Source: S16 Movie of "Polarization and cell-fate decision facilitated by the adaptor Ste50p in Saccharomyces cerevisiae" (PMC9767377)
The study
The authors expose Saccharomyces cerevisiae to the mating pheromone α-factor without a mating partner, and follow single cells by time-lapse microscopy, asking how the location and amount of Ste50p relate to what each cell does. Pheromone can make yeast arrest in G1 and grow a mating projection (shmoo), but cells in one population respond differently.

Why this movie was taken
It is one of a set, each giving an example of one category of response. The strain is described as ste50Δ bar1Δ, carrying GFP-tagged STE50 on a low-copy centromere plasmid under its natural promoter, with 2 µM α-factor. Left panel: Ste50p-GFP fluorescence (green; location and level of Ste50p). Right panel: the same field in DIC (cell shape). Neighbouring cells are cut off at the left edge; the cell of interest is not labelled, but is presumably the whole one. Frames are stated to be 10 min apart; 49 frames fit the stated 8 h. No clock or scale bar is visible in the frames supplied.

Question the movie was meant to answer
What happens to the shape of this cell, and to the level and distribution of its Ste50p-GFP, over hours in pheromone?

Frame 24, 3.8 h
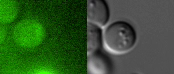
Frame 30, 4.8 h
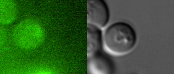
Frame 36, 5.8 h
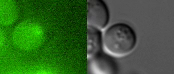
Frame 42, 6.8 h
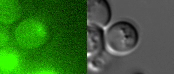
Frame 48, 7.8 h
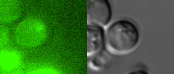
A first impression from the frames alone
Ste50p-GFP stays enriched on one side for over four hours with no bud or projection. Seen: from about 3.7 h Ste50p-GFP is brighter on the side away from the neighbours. It alternates between a compact spot (5.8, 6.3, 6.8, 7.8 h) and a broad patch (4.8, 7.2, 8.0 h), always in the same region, and the wall beside it stays round. Known: Ste50p can be tethered near Cdc42p, and in shmooing cells polarity proteins normally precede local growth. Inference: either a polarity site is stable in position but uncoupled from wall growth, or cytoplasm or nucleus is pushed aside by a vacuole. The brightest point lies inside the edge, which favours displacement. The repeated compact spot is harder to explain by displacement alone.

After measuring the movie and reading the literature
Ste50p gathers on one side, cell stays round
In one pheromone-treated yeast cell a GFP-tagged signalling protein stays brighter at one fixed place for over four hours while the cell swells only slightly and evenly, something the source paper already reports for cells of this kind.

The test that would settle what this signal is, comparison with an inert cytosolic protein and a polarity reporter, cannot be run on these movies. The substitute I could run, against a cell with a visible vacuole, did not separate the explanations. The claim is therefore about one cell and what is seen in it.

Yeast in pheromone usually gather polarity proteins at one place and then grow a projection there. In this cell Ste50p-GFP is brightest in the same direction in all 27 frames from 3.7 to 8.0 h (resultant length 0.98-0.99), and contrast rises from 0.16 early to 0.56 late. The direction is weakly favoured from about 2 h. A second tracker agrees. Total signal is flat. The neighbours' haze is on the opposite side. The visible outline swells evenly, with no bulge at the patch. The reported alternation between spot and broad patch is not supported.

What is it? Two of five other movies, S23 and S24, show patches that persist without a projection; those in S23 are plainly cortical. This supports a real patch. Against that, both cells of S19, where a large vacuole is visible in DIC, are just as persistently one-sided (0.96-0.99), and the S19 mother has almost the same peak excess and deficit as the focal cell. The focal peak also lies at about 0.6 of the radius, inside the edge. A patch on the upper or lower cortex would look like this, but so might displaced cytoplasm or an organelle. Granules move while the bright side stays, and correlation with DIC texture is weak; the side is also favoured before the smooth lens-like area appears. On balance I give a polarity patch 60%, displacement 28%. S13 and S14 were judged only by eye, because tracking failed.

The source paper reports the finding. Its Discussion cites the strip of this very movie, Fig 5 Part I A, among cells able 'to form patches but no shmoo'. Its Results describe arrested cells whose patches stabilise but that never polarise in 8 h; Fig 5 Part II F shows four and Part II G measures nine. Fig 4 and Fig 2, and the S1 and S4 Fig captions, add flat expression in no-shmoo cells and patches preceding growth, nothing that contradicts this. The authors suggest that Ste50p is below a threshold; that cause is untested here. The searches found related work on relocating polarity sites and wall mechanics, none closer. What is left as new is a time course in one cell, so interest is low.

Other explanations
1. Cytoplasm displaced by a vacuole, about 28% as main cause. For: DIC shows a smooth lower-left area and granules upper right from about frame 34; S19 matches S16 in persistence, and S19 daughter in area above half-peak (0.15 vs 0.15). Against: side favoured from about 2 h, before that lens is seen; S16 has no clear hole (deficit 0.12-0.14; S19 daughter 0.24-0.25, but S19 mother 0.11, so this is not decisive); DIC texture follows GFP weakly (correlation 0.18-0.29) and hardly better in the same frame than in other frames (0.14-0.21). 2. Nuclear, organelle or autofluorescent signal, about 9%. For: inside the edge, single channel. Against: stays put while granules move. Not testable here. 3. Bleed-through, illumination or focus, about 3%. Against: haze is on the other side; visible part of the upper-left neighbour falls smoothly to the right, no matching spot.

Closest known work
Nearest: PMC9767377 (source, opened): same cell and same finding, with a threshold explanation. Left as new: only a time course of direction and contrast in one cell. PMC10569529 (opened, passages): models Cdc42 polarity sites that relocate before stabilising; does not treat Ste50p or failed growth in the passages read. PMC5043577 (opened, passages): wall mechanics in shmooing cells; not failed growth at a patch. PMC9027094, PMC12363806: search abstracts only, not opened.

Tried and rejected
Plane-plus-Gaussian fit: failed its early-frame control, 6/6 positive. Spot/patch alternation: no two states. Automatic tracking of S13, S14 and the S19 daughter: drifted off the cells, discarded; S19 remeasured with fixed discs. Persistence, half-peak area and deficit as tests of patch against displacement: did not separate S16 from S19. Bleed-through: wrong side. Identity with Fig 5 Part II F cell 1: not decidable.

